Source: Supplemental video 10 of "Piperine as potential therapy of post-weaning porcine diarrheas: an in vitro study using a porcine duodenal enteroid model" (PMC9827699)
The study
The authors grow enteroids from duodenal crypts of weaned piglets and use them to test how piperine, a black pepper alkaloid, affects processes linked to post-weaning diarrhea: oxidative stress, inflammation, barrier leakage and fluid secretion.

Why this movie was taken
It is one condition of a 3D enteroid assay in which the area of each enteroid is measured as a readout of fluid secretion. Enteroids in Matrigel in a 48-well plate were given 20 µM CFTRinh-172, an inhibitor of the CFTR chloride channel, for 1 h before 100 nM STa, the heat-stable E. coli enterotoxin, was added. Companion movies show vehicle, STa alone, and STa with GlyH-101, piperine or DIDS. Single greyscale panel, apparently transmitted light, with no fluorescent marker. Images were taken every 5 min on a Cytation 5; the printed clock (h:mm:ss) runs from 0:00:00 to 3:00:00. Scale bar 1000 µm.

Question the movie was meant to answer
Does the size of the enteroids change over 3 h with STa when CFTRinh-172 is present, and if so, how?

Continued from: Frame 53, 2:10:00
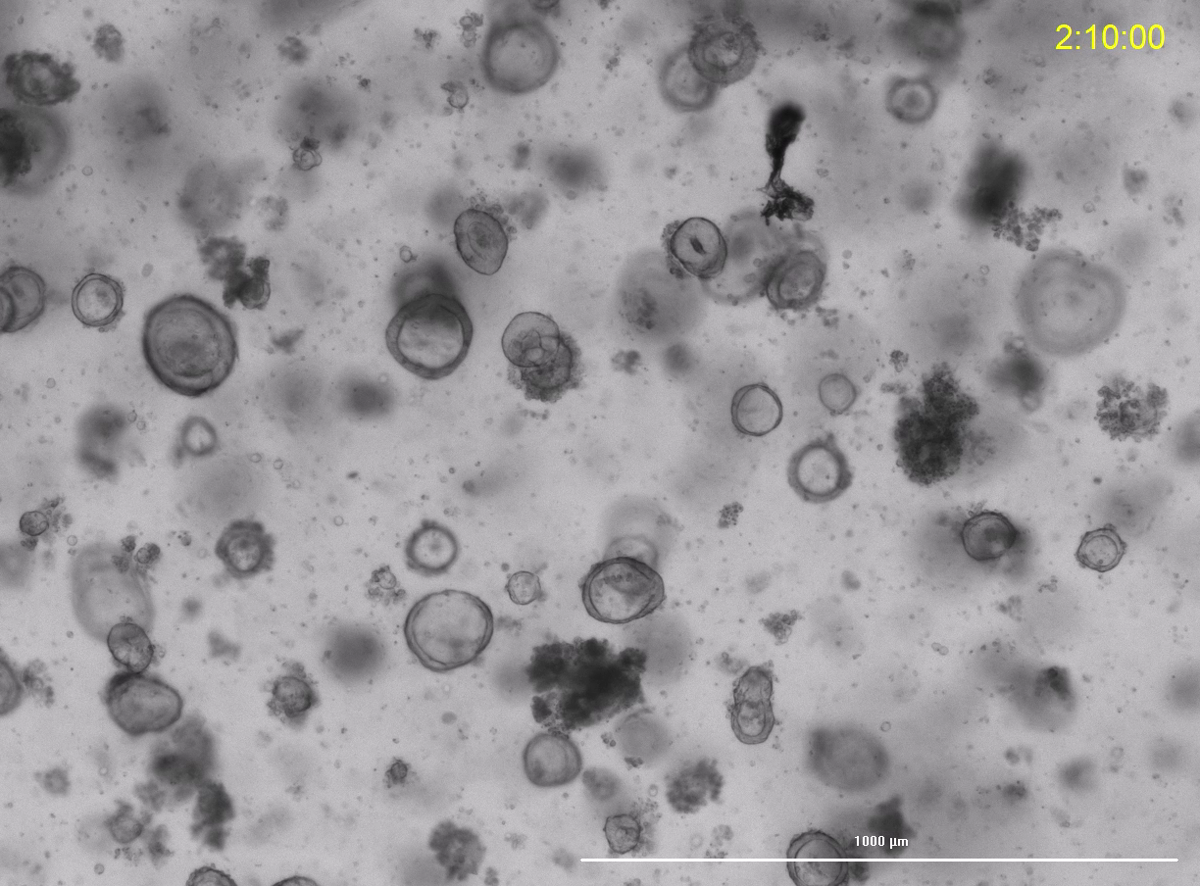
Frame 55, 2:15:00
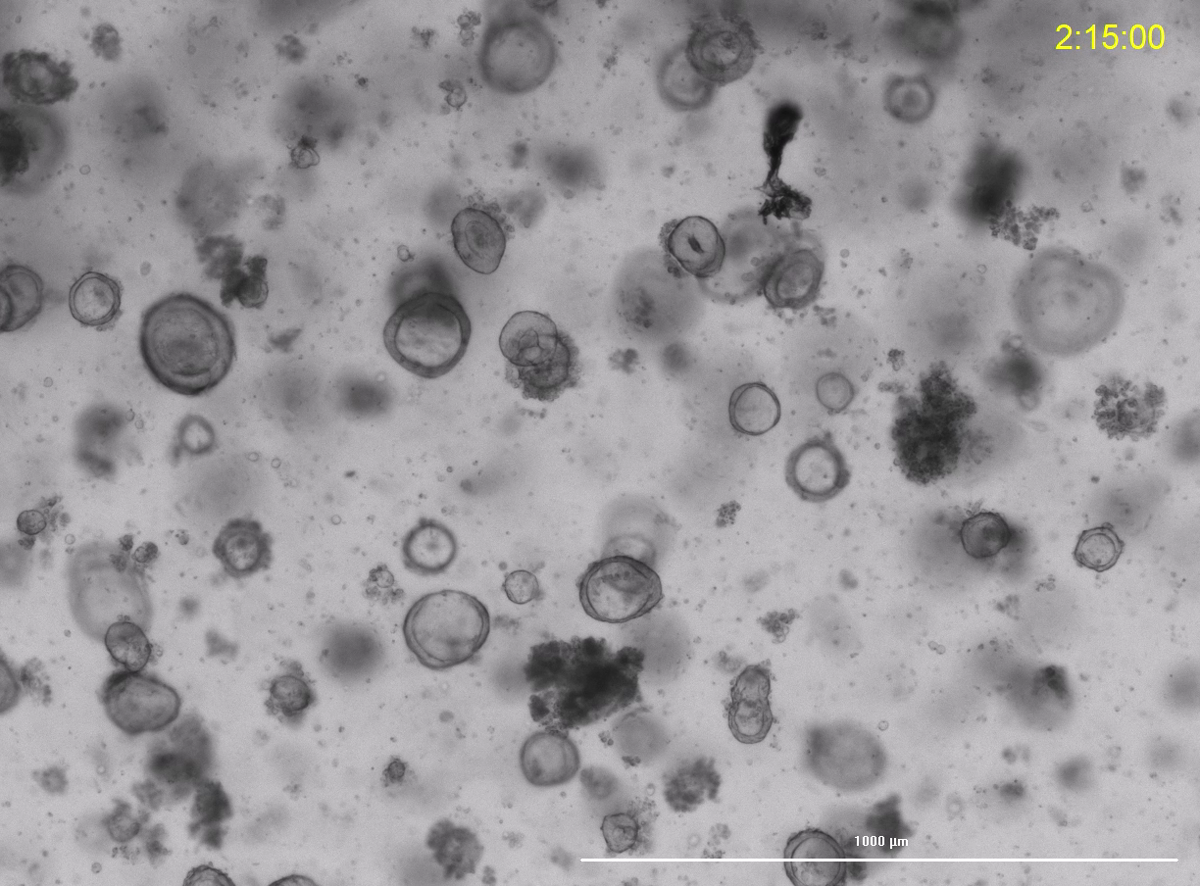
The thin-walled cyst lying over the dark, blurred enteroid continues to lose lumenal fluid. Its outline narrows by roughly another 8% in 5 min and becomes rounder, with a slightly rougher rim, as expected when a stretched epithelium recoils around a smaller lumen. Deflation over two successive intervals suggests that fluid is escaping through a small or partly resealing leak and not in one burst, although no breach is visible. Faster absorption in this cyst alone is possible but less likely, since its ring-walled neighbour does not shrink.

The thin-walled ring-shaped cyst does the opposite and widens by about 3%, the third gain in a row since its collapse ended at 2:00. Its epithelium has therefore probably resealed and is secreting again. The elongated cyst with debris shows little further narrowing, so its leak may have slowed once the pressure fell, or it too may have resealed. The thick-walled oval cyst and most others stay the same size, and the ragged clumps share only a few micrometres of drift. Barrier loss is still confined to individual enteroids, and net fluid entry persists under CFTRinh-172.

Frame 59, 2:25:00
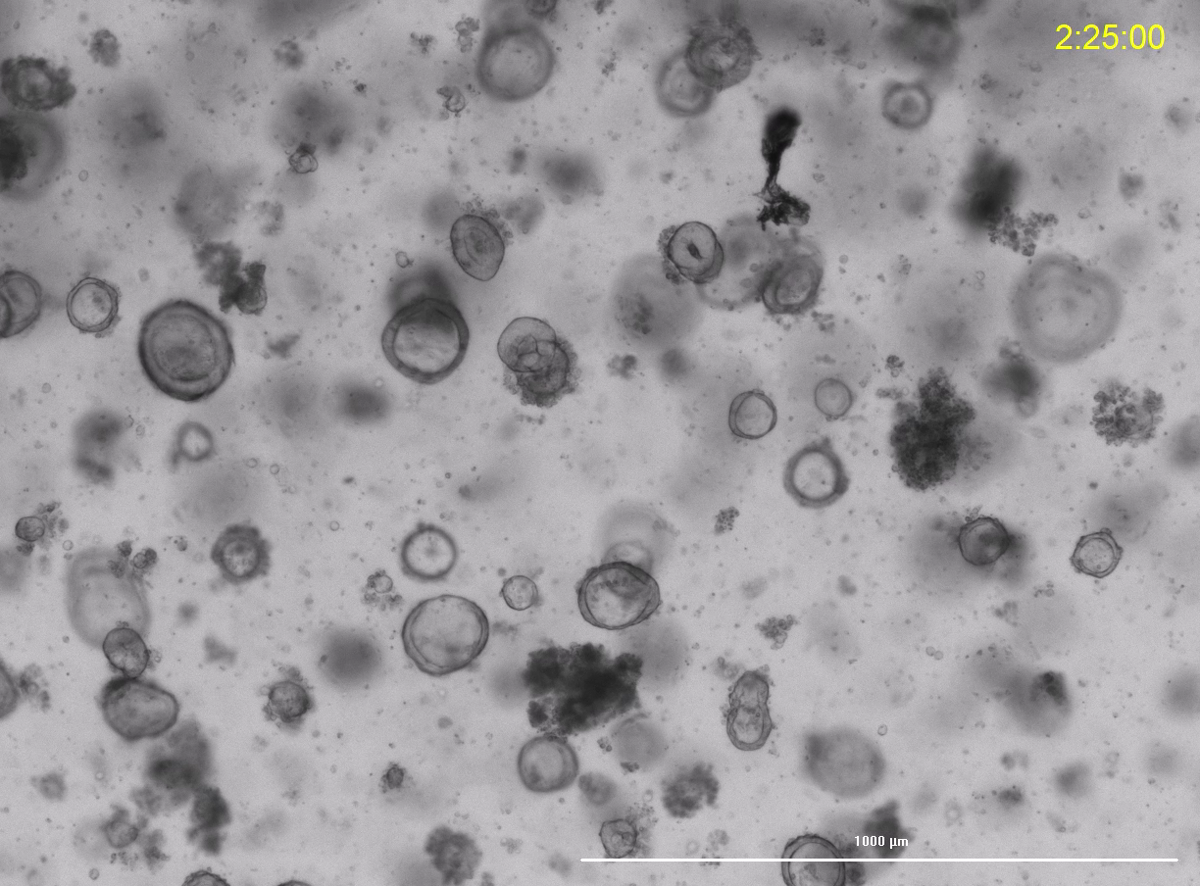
The small sphere with a clear lumen, one of the enteroids that filled slowly earlier, now loses fluid. Between 2:15 and 2:20 its outer diameter falls by roughly 8%, or about a fifth of its total volume if it is spherical. Its wall then looks doubled along one side, probably where slack epithelium has folded inward. It changes little by 2:25, and its smaller neighbour and the adjacent thick-walled cyst do not shrink, so a brief local leak that slowed or resealed as pressure fell is more likely than a general switch to absorption. No breach is visible.

The earlier casualties are recovering. The thin-walled ring-shaped cyst widens by about 5% in these 10 min and its lumen clears, continuing a steady rise since its collapse. The cyst over the dark, blurred enteroid has stopped shrinking and regains about 2%, as do the small ring-walled cyst and the one beside the large dark clump. Refilling needs a resealed epithelium and net fluid entry. Porcine enteroids that burst while swelling have been seen to swell again in other work (PMC8235647). The elongated cyst with debris stays about the same size, as do most intact enteroids.

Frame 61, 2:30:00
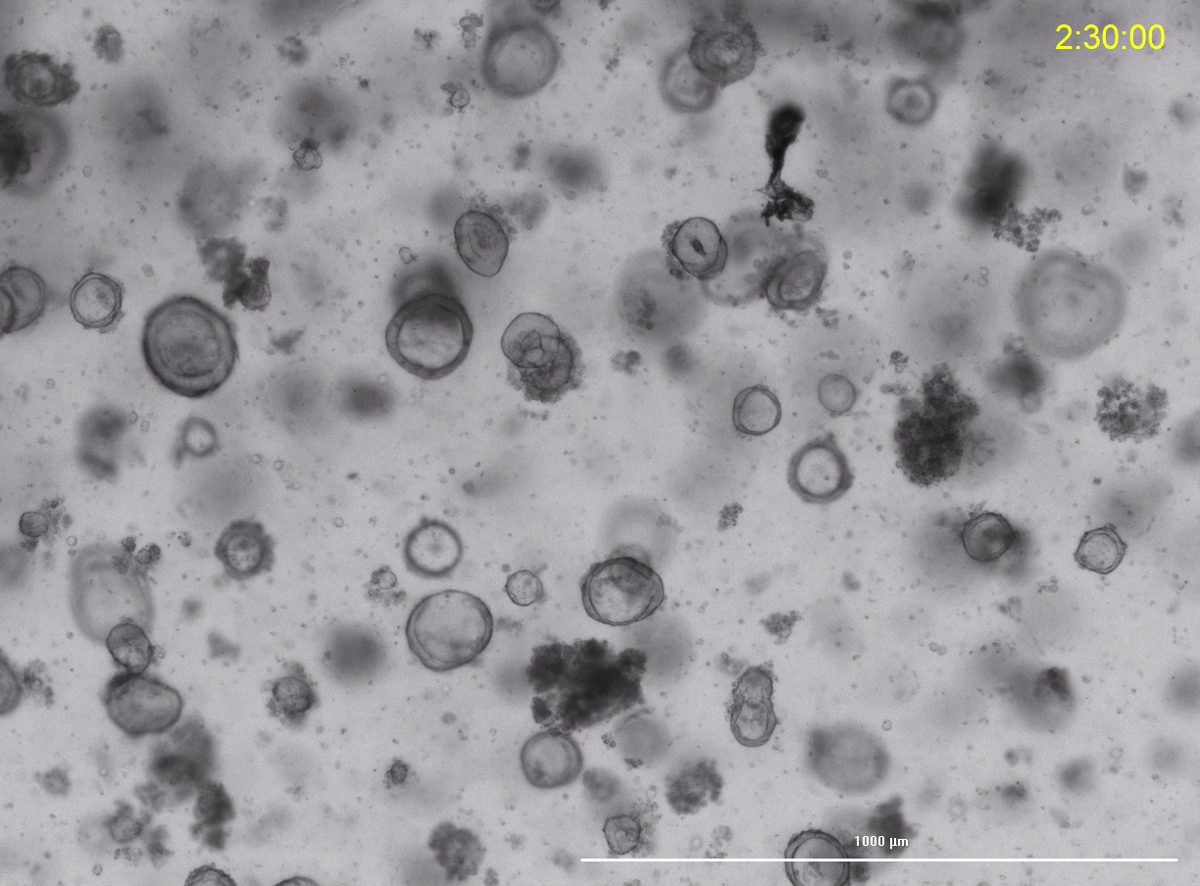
The enteroids lose no further fluid between 2:25 and 2:30, and several that deflated earlier go on refilling. The thin-walled ring-shaped cyst and the small speckled cyst near it widen by about 2%, and the cyst over the dark, blurred enteroid, the small ring-walled cyst and the one beside the large dark clump by about 1%. The gain in any single step is near the limit, but in the ring-shaped cyst it extends a rise that has run without a break since 2:00, so its refilling is now clear. The small sphere with a clear lumen keeps its reduced diameter and doubled wall on one side. The elongated cyst with debris changes by no more than about 1%.

This supports leaks that closed once pressure fell, because a persistently open breach would probably empty the lumen further. Most intact enteroids, such as the thick-walled oval, barely change. Deflated cysts filling faster than full ones would fit wall tension and lumenal pressure slowing the full ones, with secretion continuing in both. The enteroids and ragged clumps shift together by about 10 µm, consistent with gel or stage drift.

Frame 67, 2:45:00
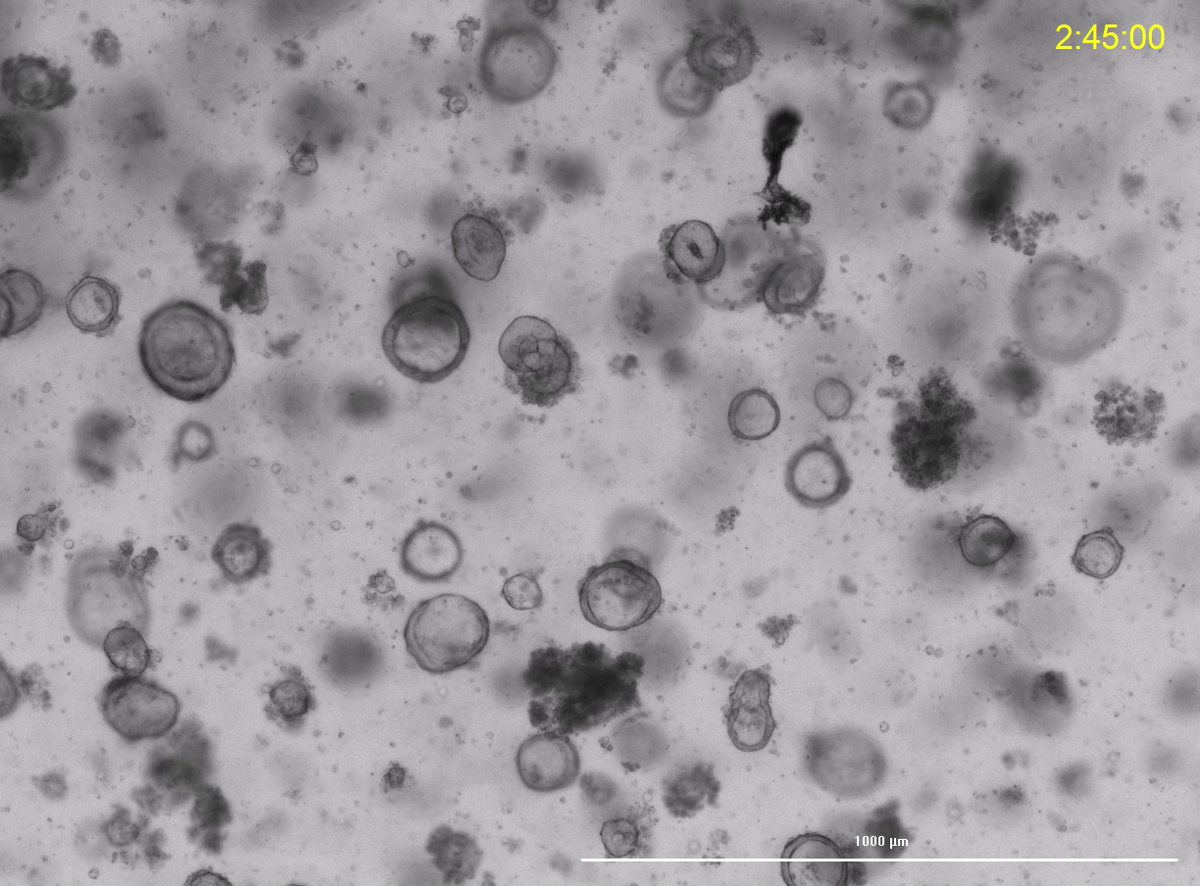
The deflated enteroids keep refilling between 2:30 and 2:45. The thin-walled ring-shaped cyst and the small speckled cyst near it widen by about 5%, and the small sphere with a clear lumen, which deflated around 2:20, by about 4%, building gradually with no jump. The cyst over the dark, blurred enteroid gains about 4%, the small ring-walled cyst 3% and the one beside the large dark clump 2%. For a sphere, 4% in diameter is about 13% more total volume, so the small sphere has recovered roughly half of what it lost. Its wall still looks doubled along one side, so the slack epithelium has not fully smoothed out. The elongated cyst with debris regains a little length and a clearer lower lumen.

Refilling in so many separate cysts strengthens the idea that each leak resealed, because fluid can accumulate again only if entry exceeds escape. The thick-walled oval and other intact cysts hardly change, and the irregular thin-walled cyst is about 3% narrower, close to the limit. No new collapse appears. Net fluid entry therefore persists late under CFTRinh-172, through residual CFTR, another chloride exit or reduced sodium absorption, and shows best where a lumen has room to refill.

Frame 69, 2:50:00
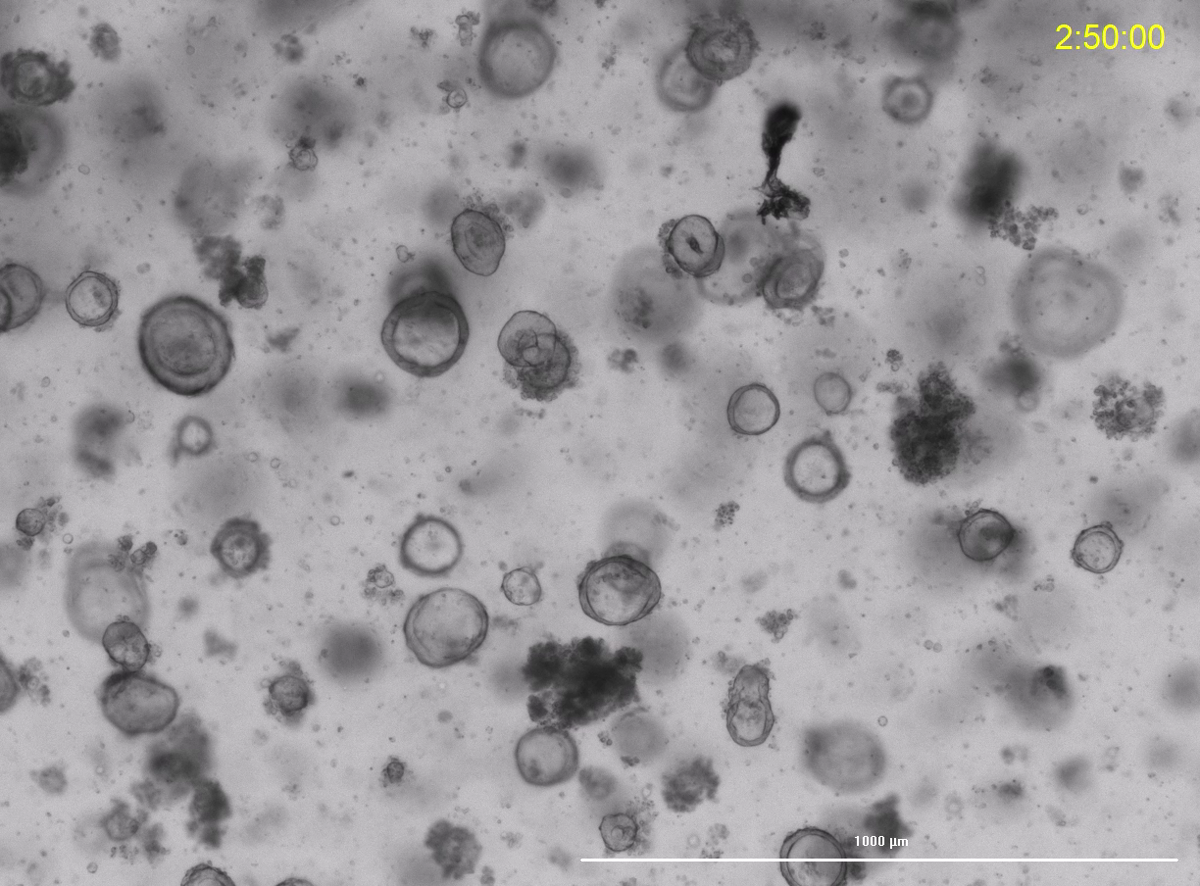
The enteroids mostly hold their lumenal fluid between 2:45 and 2:50, with no new collapse. The cysts that deflated earlier still edge upward: the thin-walled ring-shaped cyst, the small speckled cyst near it and the small sphere with a clear lumen widen by 1 to 1.5%, too little to judge in one step alone but in line with their previous pace. The sphere's wall still looks doubled along one side, so the epithelium has probably not regained its earlier tension. The thick-walled oval and most intact cysts do not change, and the elongated cyst with debris stays waisted. The ragged clumps shift with the cysts by nearly 10 µm, so that motion is gel or stage drift.

Continued gain in cysts that had deflated fits leaks that closed, since a wide-open breach would probably prevent it. In the intact cysts, entry and loss now look close to balanced, perhaps because lumenal pressure and wall tension oppose further filling, although slow entry could still hide in a single 5-min step.

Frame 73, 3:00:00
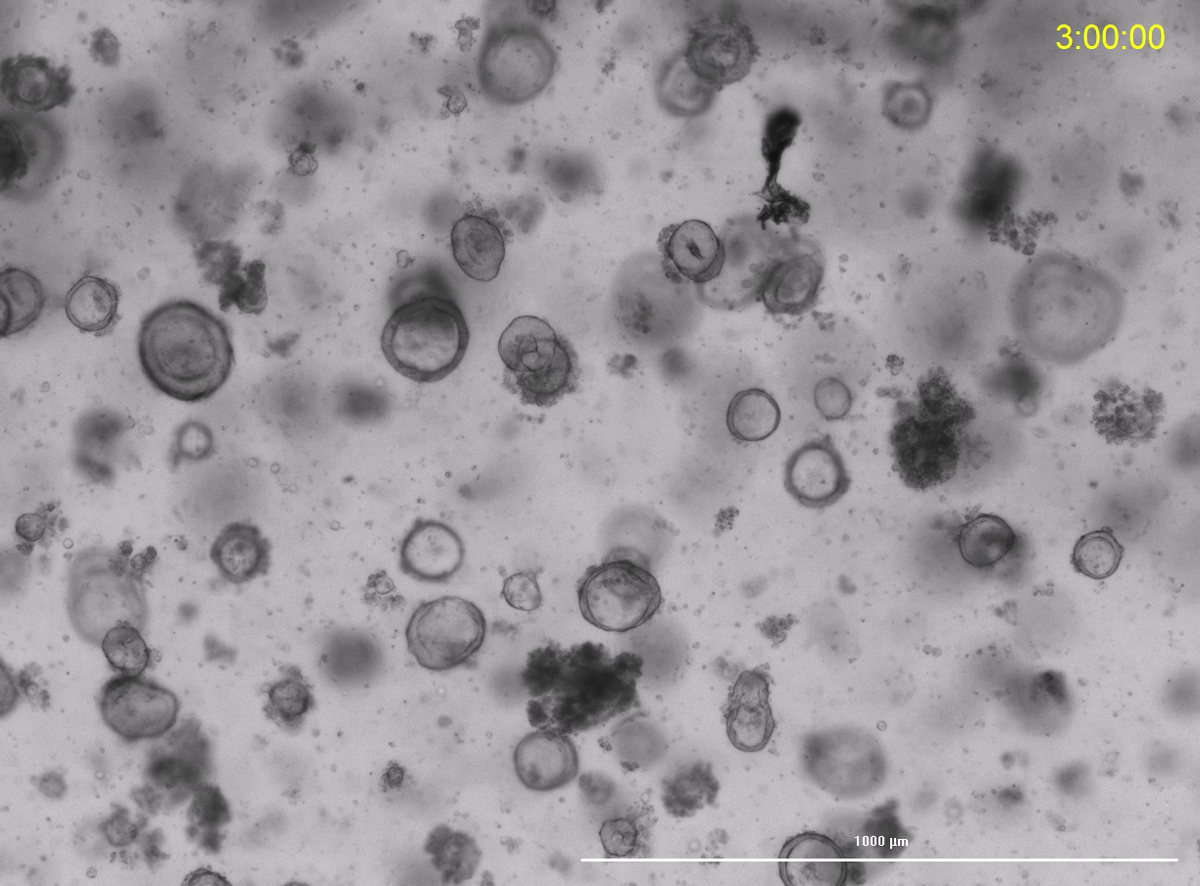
The irregular thin-walled cyst below the ring-shaped one, a steady filler until about 2:10, now loses some lumenal fluid. Its diameter falls by about 6% between 2:50 and 3:00, mostly in the last 5 min, or roughly a sixth of its volume if it is spherical. Its neighbours do not shrink, so a small local leak is more likely than a general switch to absorption, though no breach is visible and one late step cannot show whether it continues. The thin-walled ring-shaped cyst and the small sphere with a clear lumen each gain nearly 2%, and the cyst beside the large dark clump slightly more, which fits refilling after their leaks resealed. Most other enteroids hold steady.

Over 3 h, then, most enteroids swelled slowly but substantially with STa and CFTRinh-172, the thin-walled ones by a third or more in diameter, while several deflated locally and refilled. The vehicle well shows almost no growth, so STa is the probable driver. Enteroids in the STa-alone well grow no more than these, so these wells give no sign that 20 µM CFTRinh-172 restrained the swelling, although different enteroids in single wells cannot measure inhibition.

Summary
Duodenal epithelium encloses a sealed lumen, so net ion and water entry inflates the enteroid. In intestine generally, STa raises cGMP through guanylyl cyclase C, opens CFTR and restrains sodium absorption (PMC9276936); neither cGMP nor channel activity was measured here. With CFTRinh-172 present, enteroids showed no resolvable filling for about 10 min. Lumens opened from 0:15, and most cysts then filled steadily, at about 1% in diameter per 5 min until 1:50. Of 16 well-outlined cysts, the typical one was 19% wider by 1:15 and 27% wider at 3:00 than at 0:10. The thick-walled oval cyst's short axis grew by about a quarter with little lengthening; several thin-walled cysts peaked 30–45% wider. The cyst with the dark core hardly changed. From 1:30, single enteroids deflated abruptly: one at the field edge first, the ring-shaped cyst at 1:55–2:00, others up to 2:20, and the irregular cyst at 3:00, probably through local leaks. Most then refilled; the ring-shaped cyst regained about a quarter in width between 2:00 and 3:00. Net fluid entry therefore persisted late, while intact cysts nearly levelled off.

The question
Yes: most enteroids enlarge with STa despite CFTRinh-172. Growth starts after a lag, is visible by 0:15–0:35, and continues to about 1:50; 0:10, 0:35, 1:15 and 1:50 show it best. After that, size trends diverge: some cysts deflate (2:15), several refill (3:00), and a few barely change throughout. In the companion wells, measured the same way on 11 or 12 cysts each, the typical gain from 0:10 to 3:00 was about 2% with vehicle, 14% with STa alone and 2% with STa plus GlyH-101. So the swelling is probably toxin-driven, and these wells give no sign that CFTRinh-172 reduced it. One reason could be the species: pig CFTR is about 20 times less sensitive to CFTRinh-172 than human CFTR (half-block near 1.9 against 0.08 µM, PMC11303713). Yet 20 µM is well above that, so limited access or another chloride exit may also matter. GlyH-101 also blocks other anion channels (PMC9849171), so its effect does not single out CFTR. The cysts were hand-picked, each condition is one well with different enteroids, and focus varies; replicate wells would be needed to measure inhibition.

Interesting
1. Several enteroids swell, deflate and refill at different times. This could mean that pressure opens a brief junctional or cell-extrusion leak that then reseals; reversible bursting is described in porcine enteroids (PMC8235647). Deflation and refilling are clear; the leak is only probable. Lumen-injected fluorescent dextran with a membrane label would test it.

2. Late in the movie, deflated cysts refill while full ones scarcely grow. Wall tension and lumenal pressure may hold back full cysts even though all still secrete. The contrast is clear, the cause a guess. Withdrawing a little lumenal fluid from a full cyst by micropipette, and watching whether it refills, would test it. Neighbours also differ throughout: the cyst with the dark core barely changes, for unknown reasons.

3. The elongated cyst deflates into a waisted, two-lobed shape and stays waisted at 3:00, with its lower lobe rounder and partly refilled. A stiff or contractile waist might limit flow between the lobes. The shape is clear, the mechanism a guess. Dye injected into one lobe, with actomyosin imaging and myosin inhibition, would test it.

